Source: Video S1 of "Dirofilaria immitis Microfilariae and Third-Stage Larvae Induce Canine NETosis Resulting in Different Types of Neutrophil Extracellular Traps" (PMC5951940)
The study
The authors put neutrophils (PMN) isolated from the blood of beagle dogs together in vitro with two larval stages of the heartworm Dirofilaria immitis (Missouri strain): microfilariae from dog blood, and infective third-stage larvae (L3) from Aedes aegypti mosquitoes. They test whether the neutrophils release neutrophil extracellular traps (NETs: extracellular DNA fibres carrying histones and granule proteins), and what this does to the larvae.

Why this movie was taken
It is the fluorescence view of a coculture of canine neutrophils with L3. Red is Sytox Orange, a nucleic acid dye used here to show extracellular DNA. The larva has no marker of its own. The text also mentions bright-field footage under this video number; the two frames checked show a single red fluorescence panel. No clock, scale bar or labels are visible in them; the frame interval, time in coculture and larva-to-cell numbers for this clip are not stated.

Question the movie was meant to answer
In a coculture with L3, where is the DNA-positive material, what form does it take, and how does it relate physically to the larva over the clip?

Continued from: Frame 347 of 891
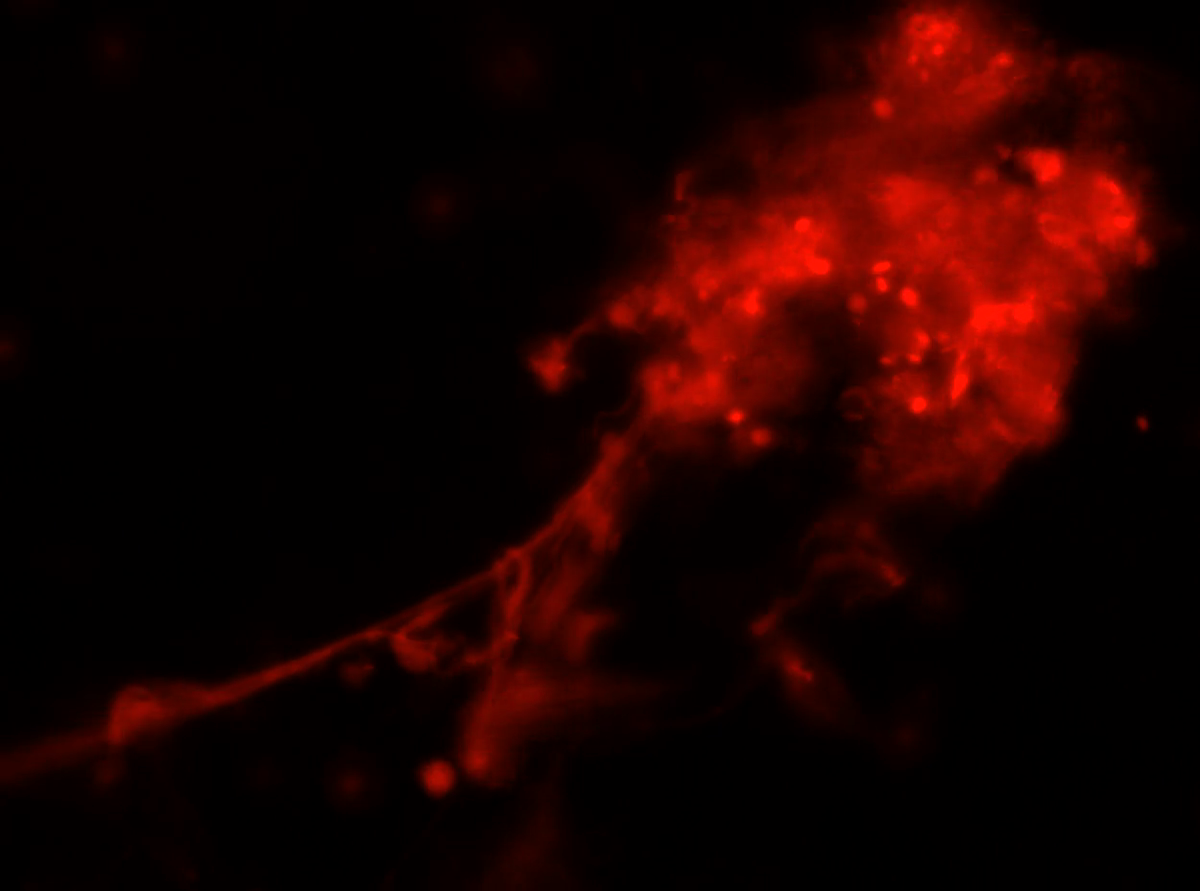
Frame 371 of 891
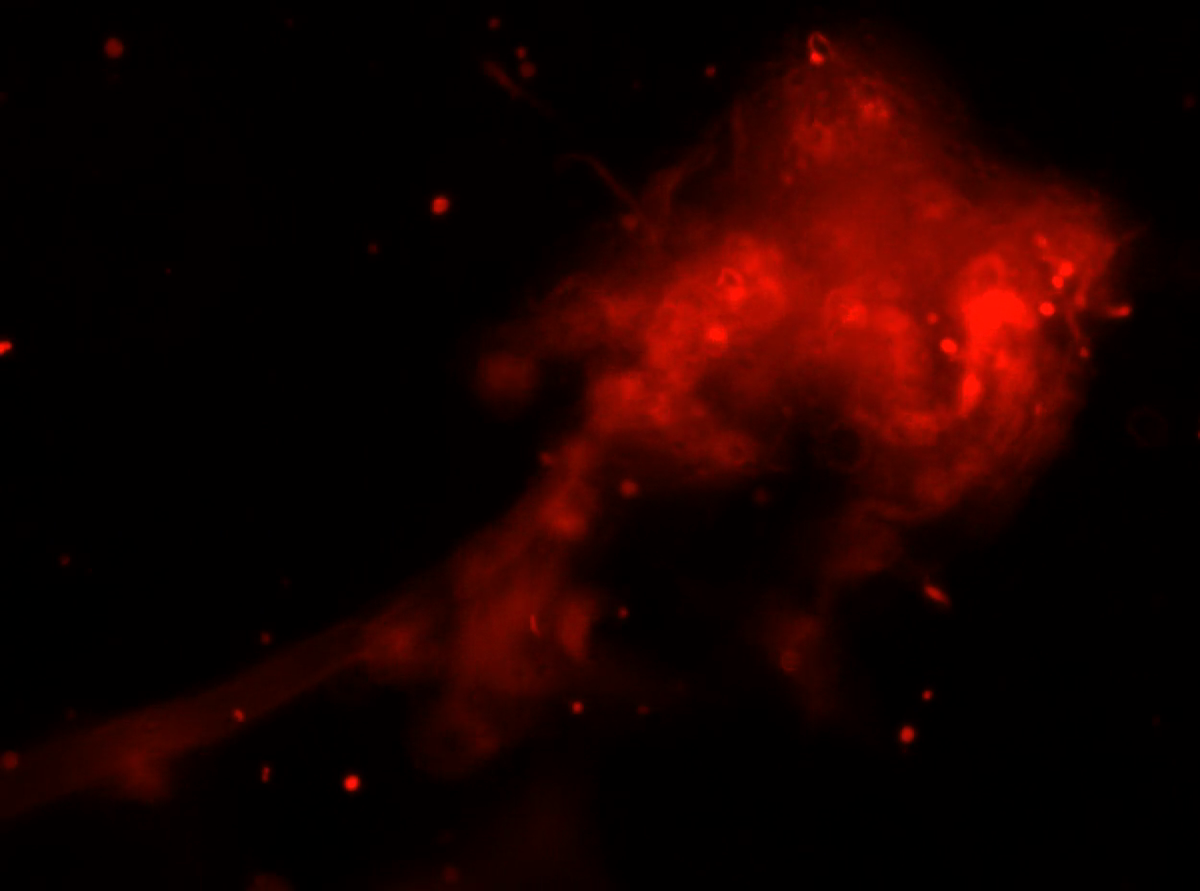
The stretched DNA-rich mass relaxes again: the upper lobe slides smoothly back into view and toward the cord, and the core's inner nuclei follow, while the brightest cluster in the outer lobe barely shifts. The small dark gap near the outer rim closes early. Fine parallel strands then appear along that lobe's outer edge, probably chromatin held under tension there, although refocusing helped reveal them and later blurred them. An easing L3 or elastic recoil would both fit.

Focus also moves to another depth. Scattered nuclei sharpen without moving as the cord, veils and tethered dead-looking cell blur, so these are not new deaths. The fixed cells probably rest on the dish, with the tangle at another height, so they report the stage but not any local flow around the tangle. Curved strands beyond the core's upper margin now show, more likely brought into focus than newly released.

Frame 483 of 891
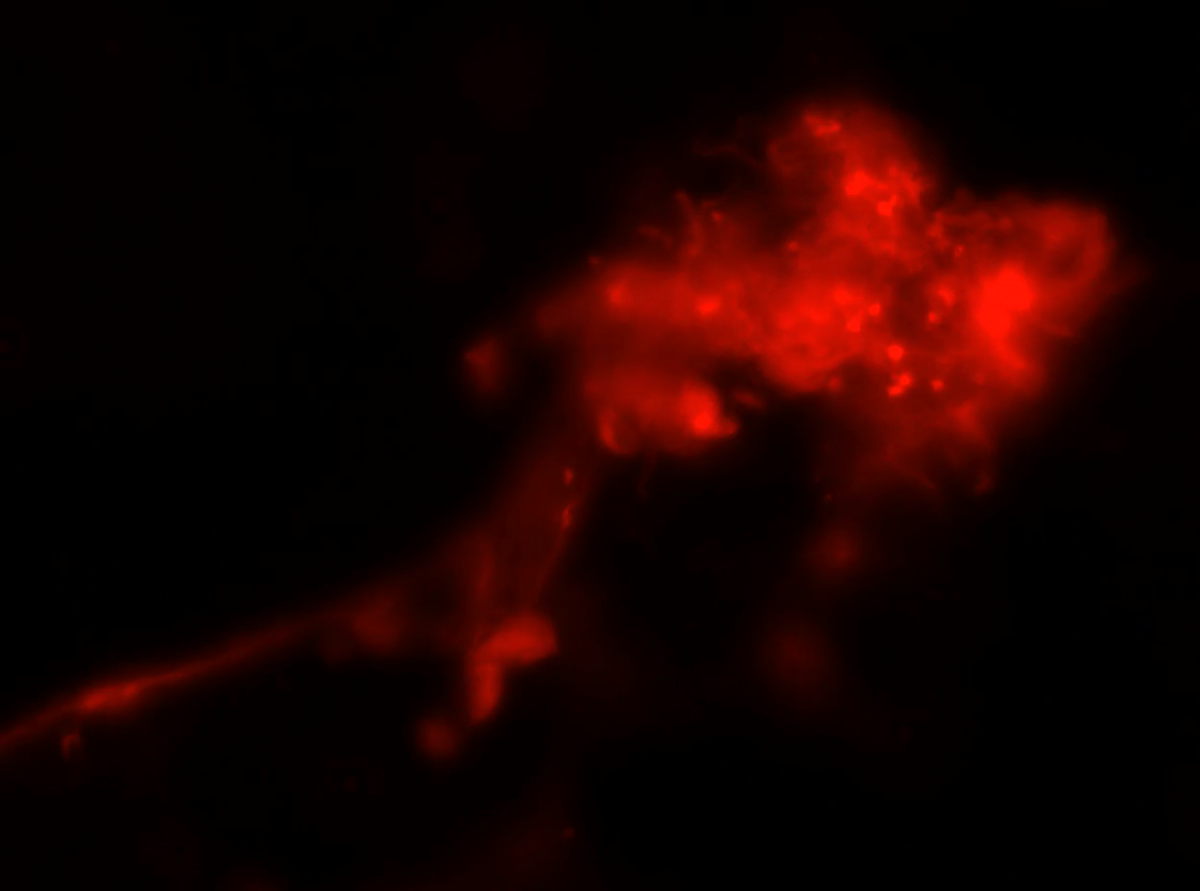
The DNA-rich mass only sways for about two-thirds of this interval and is then compressed in stages, with the two ends moving one after the other. The upper lobe drops toward the core first, at about frames 445–449, and sinks further over the next steps. The cord's far end rises a little at that time, then makes its own fast upstroke near frames 461–469 and is already falling back by the end. The outer lobe's brightest cluster moves little while the core is drawn toward the cord, so the tangle is deforming rather than drifting as a block. An unseen L3 whose bend travels along its body would fit this lag, although two separate pulls or local flow remain possible.

Earlier, parallel strands along the outer lobe's edge become clear, then shorten. After the lobe drops, a finer mesh shows at the lower margin, perhaps slackened chromatin, perhaps another layer coming into focus. The cord's veil gathers into a compact clump before the main jerk, then hangs from thin struts; the dead-looking cell beneath rises with it, so that tether still holds.

Focus moves away from the scattered nuclei, which fade without being removed, supporting a tangle lying at another height. The hanging strand's renewed patchiness and the core's short filaments are therefore weak evidence for breakage or new NET release.

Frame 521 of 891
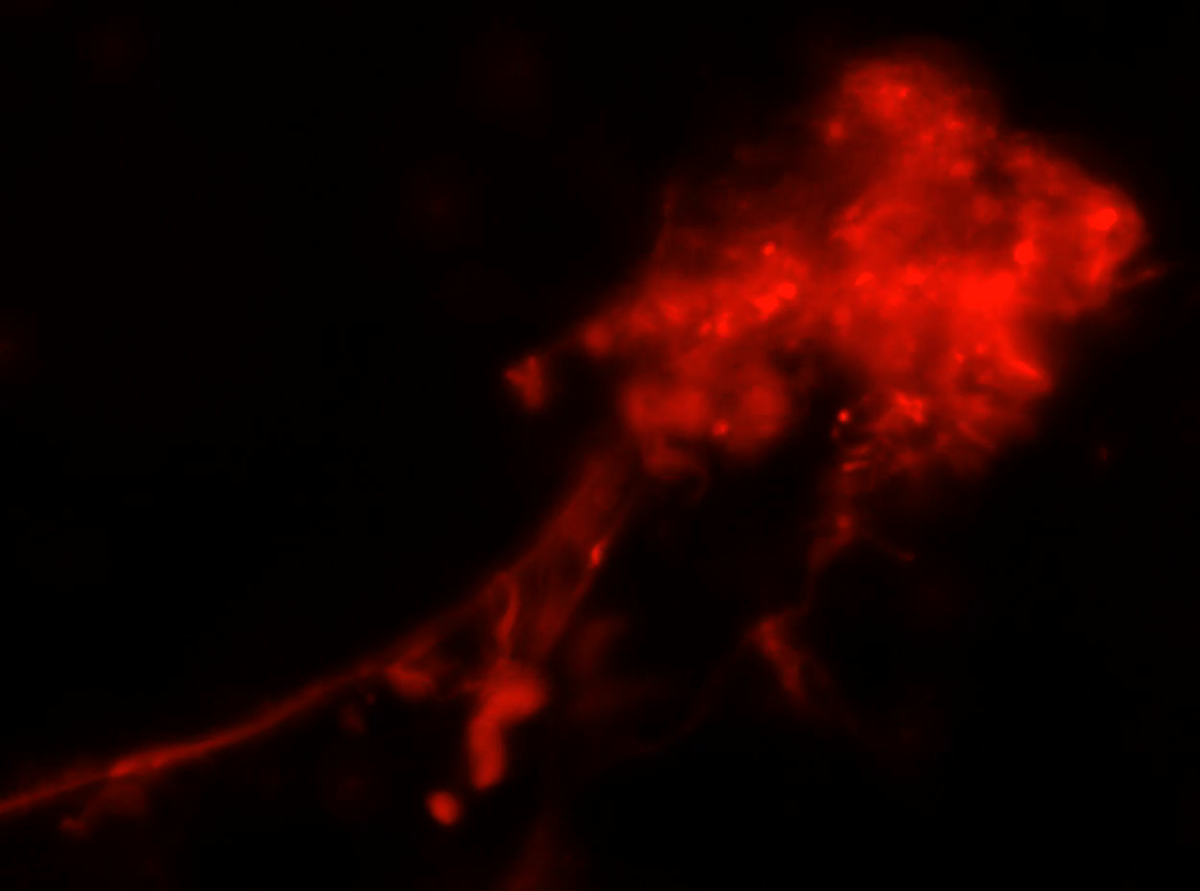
The squeeze on the DNA-rich mass is undone in two steps. First, the cord's far end goes on sinking slowly, with a small reversal, and the veil clump and dead-looking cell descend with it, while the mass only sways outward and back by one or two nuclear widths. Then the mass abruptly jerks away from the cord. Its upper lobe lifts outward, the outer lobe rounds up and loses its rimmed hollow, and the core's inner nuclei follow by more than three widths, but the brightest cluster hardly shifts. An unseen L3 re-bending fits this jerk, though the separate timing again leaves room for two pulls rather than one driver moving both ends.

A small clump at the core's inner margin is drawn along, apparently on a short thread, so it is probably tethered too. The speck outside the outer lobe stays put during the jerk; if it is the same one as before, my tether inference was too strong.

Returning focus shows the hanging strand as almost continuous, with a faint arc toward the veil, so its patchiness was mostly defocus. Nothing clearly tears, and finer filaments showing now need not be new NETs.

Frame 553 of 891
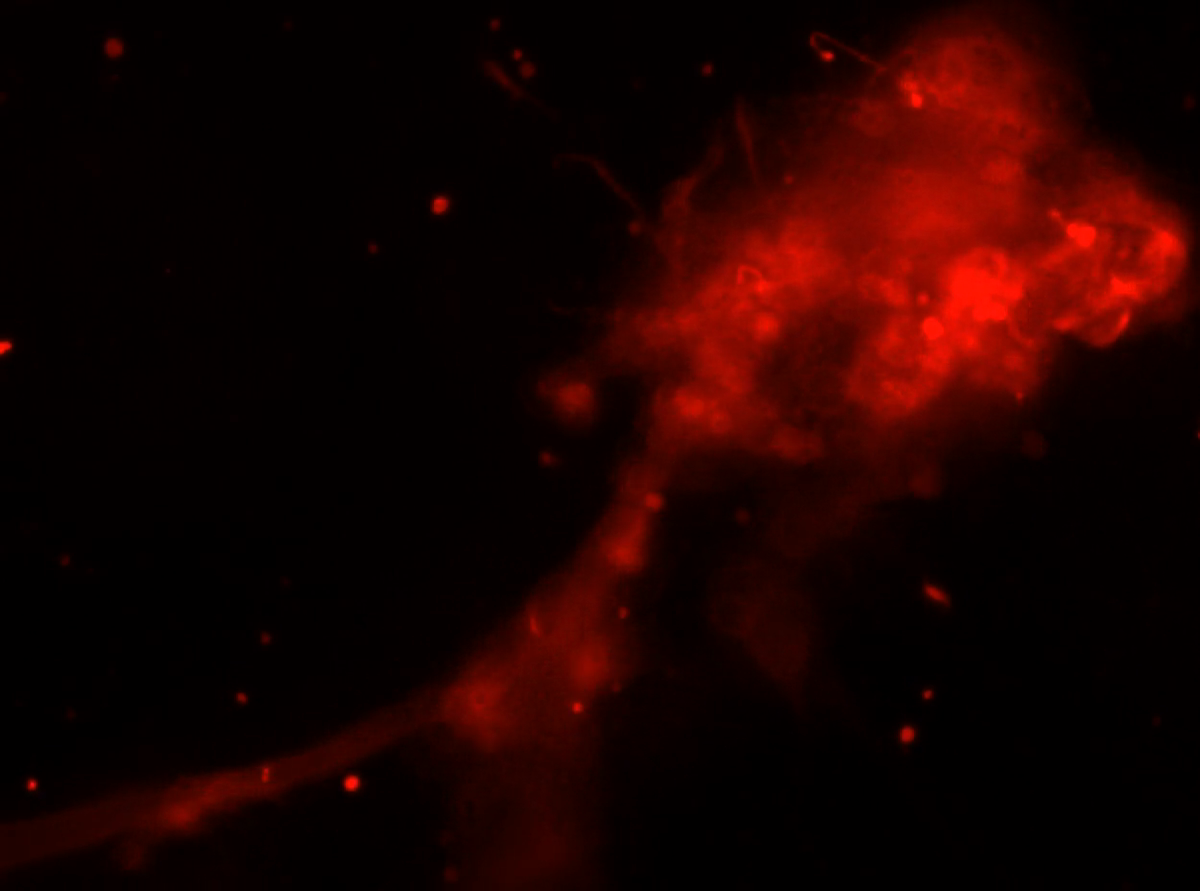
The DNA-rich mass recoils slightly toward the cord, then is drawn slowly outward again. The outer lobe swings away and turns while the brightest cluster hardly moves, so the tangle shears and a notch opens between them. A rimmed hollow reopens in the lobe, again a fold or a gap that an unseen L3 could occupy. Before this, nuclei separate clearly in the core and parallel strands form below the brightest cluster, as chromatin under tension would align.

The speck outside the outer lobe creeps inward as the lobe moves out, so the earlier tether to that lobe looks doubtful; local flow, or a link elsewhere, could explain it.

A late focus shift to the depth of the settled nuclei sharpens them in place and blurs the cord, veil and hanging strand to haze. Thin, curled filaments beyond the upper margin emerge with this shift. They may be NET strands, but are probably pre-existing, and nothing shows fresh release or detachment.

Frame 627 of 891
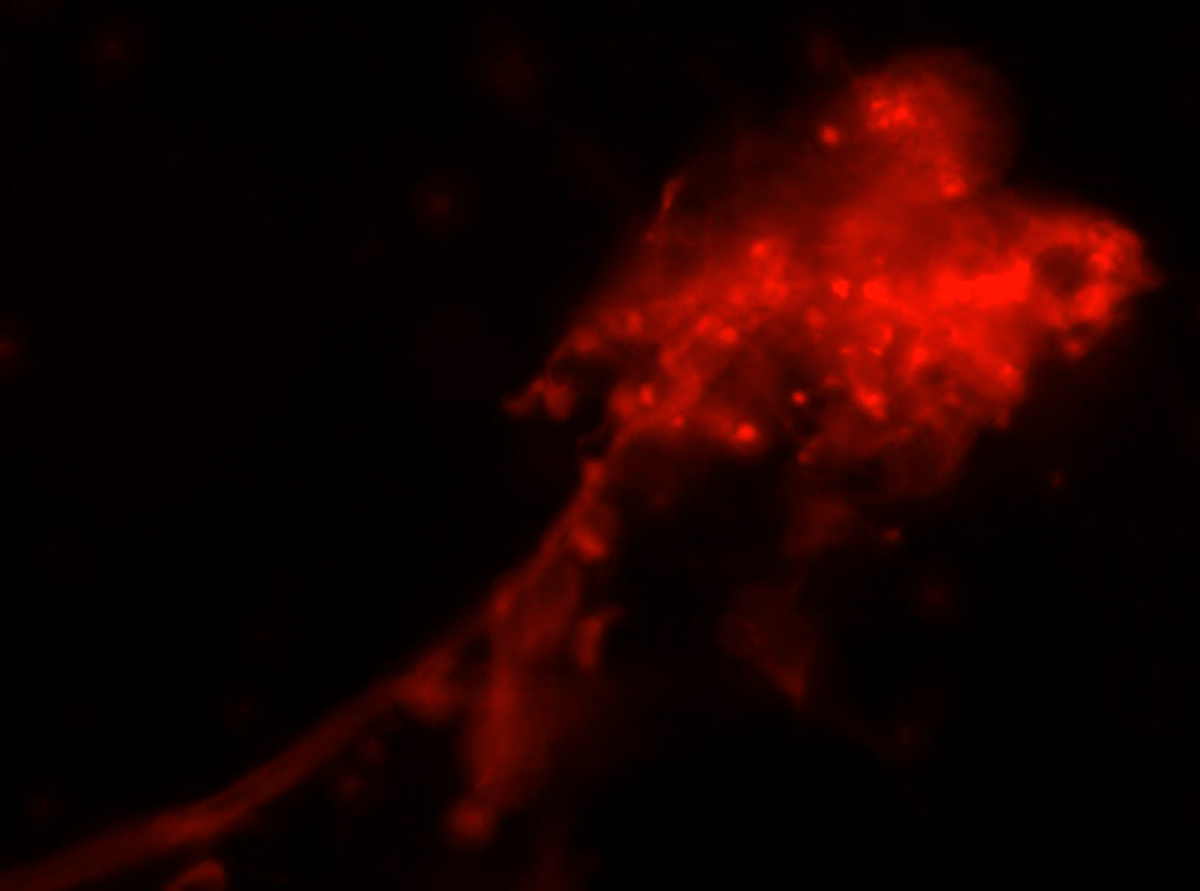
The DNA-rich mass mostly holds position at first while the cord's far end keeps sagging to its lowest point and partly leaves the field. The mass then recoils toward the cord, largely while focus is at the settled cells. Its upper lobe moves farthest, but core nuclei and the outer lobe follow, so it behaves more like a block than in earlier tugs. Settled cells stay fixed. An unseen L3 re-bending, or elastic recoil, could drive this; late on the cord rises again.

The rimmed hollow opens, pinches to a slit as the recoil ends, then reopens against the brightest cluster as the notch closes. Such reversibility suits a flexible fold or a gap around the worm. The cord's upper part swings with the mass, and its veil, earlier showing fine aligned strands, narrows into struts ending in a clump. A strand now visibly joins the clump at the core's inner margin, supporting its tether.

The speck outside the outer lobe drifts outward as the lobe retreats, favouring local fluid displacement over a tether. The curled filaments return unmoved whenever focus reaches the settled cells, so they are probably pre-existing strands stuck near the dish, not fresh NETs. Small dark round spots stand out in the upper lobe's haze at that focus; they may be unlabelled living cells, but that is a guess.

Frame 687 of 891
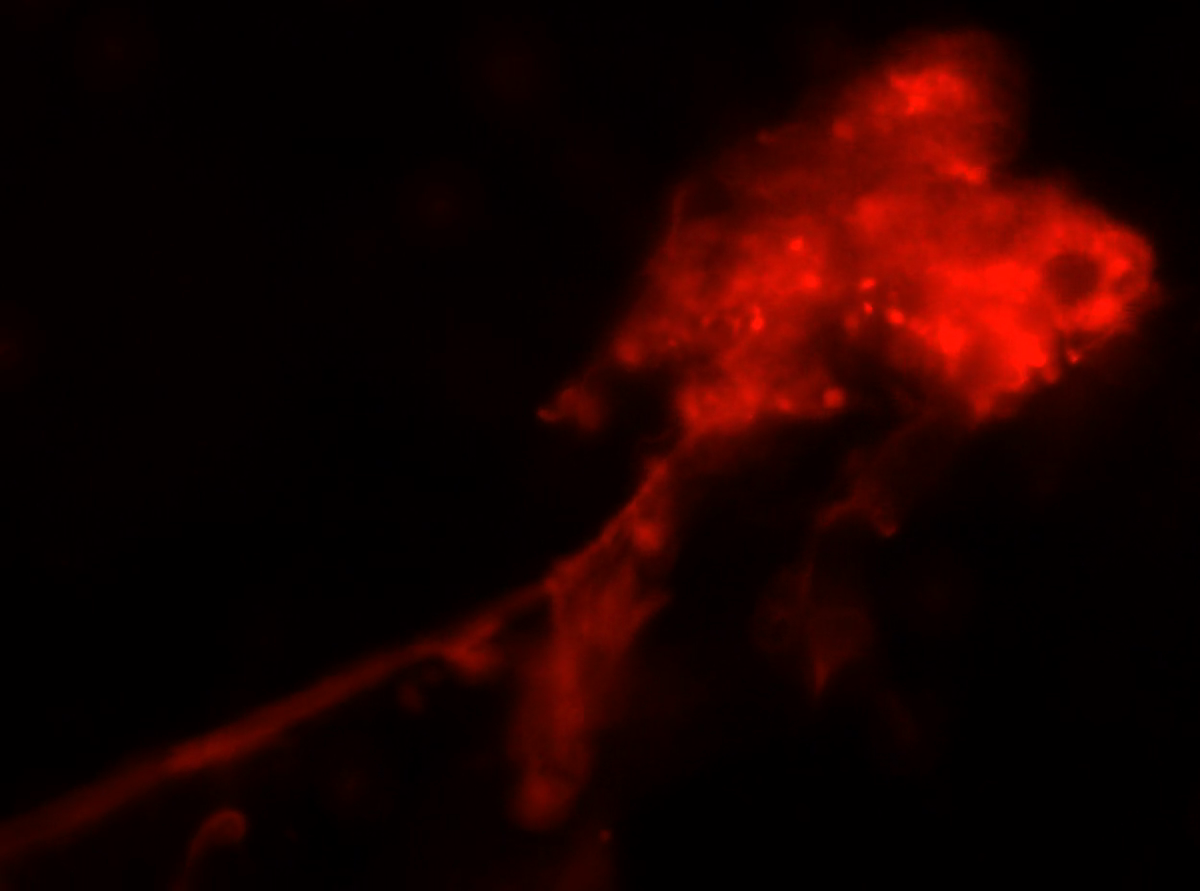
The DNA-rich mass rocks and slowly sinks at first. The cord's far end then swings up by about seven nuclear widths and draws taut, and only after that does one abrupt jerk haul the inner core outward while the tip of the outer lobe hardly moves lengthwise. The core therefore folds against that lobe, the upper lobe lifts, and a dark bay opens along the lower margin. An unseen L3 bending could drive this; local flow would less easily produce such a sudden, uneven deformation while settled cells stay fixed.

The outer lobe's rimmed hollow blurs and reopens but keeps a steady, nearly round outline about four nuclear widths across. If those nuclei are about 7 µm wide, the hollow is close to the body width of a heartworm L3, on average 29 µm in older mosquito-reared larvae [PMC5319011]. That makes it the best candidate here for dye-free space around the worm, but no worm surface shows and the clip has no scale bar.

Curled strands show along the lower sheet before the jerk, then vanish as the sheet gathers in, probably slack chromatin bunching or leaving focus. The veil first spreads into a long haze, then narrows to a hanging clump as the cord tightens. A hooked body beneath the cord rises with it, probably tethered. The clump at the core's inner margin follows only partway but appears still joined. Nothing clearly breaks free, and no new NET release is evident.

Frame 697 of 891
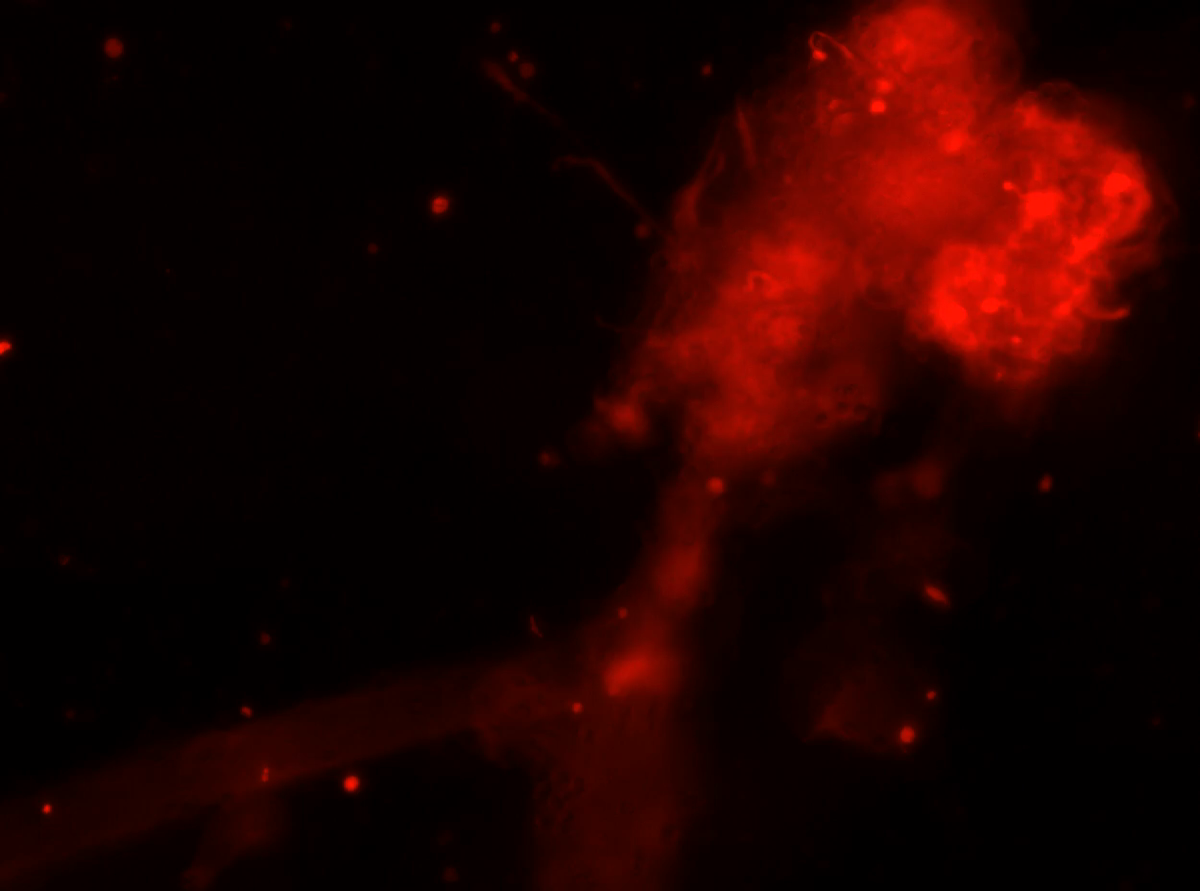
The outer lobe of the DNA-rich mass rolls and rounds up while the cord slackens, so the strain of the last jerk is redistributed rather than released as one recoil. The rimmed hollow vanishes almost at once, and a dark notch deepens between lobe and core. A streaked, tapered point on the lobe's lower edge persists, then quickly draws in, as chromatin losing a pull there might. An unseen L3 turning beside or within the lobe would fit, though elastic folding also could.

The upper lobe shifts partly out of view, while the cord's junction with its veil drops and bends sharply. The hooked body sinks too, supporting its tether, and the veil trails downward with faint aligned strands.

Focus reaches the settled nuclei, so their sharpening and the familiar curled filaments are neither new deaths nor new NETs. The hanging strand stays visible until late, then blurs without clear breakage. Tiny dark spots within the core and veil may be unlabelled living cells seen against DNA haze, but that is a guess.

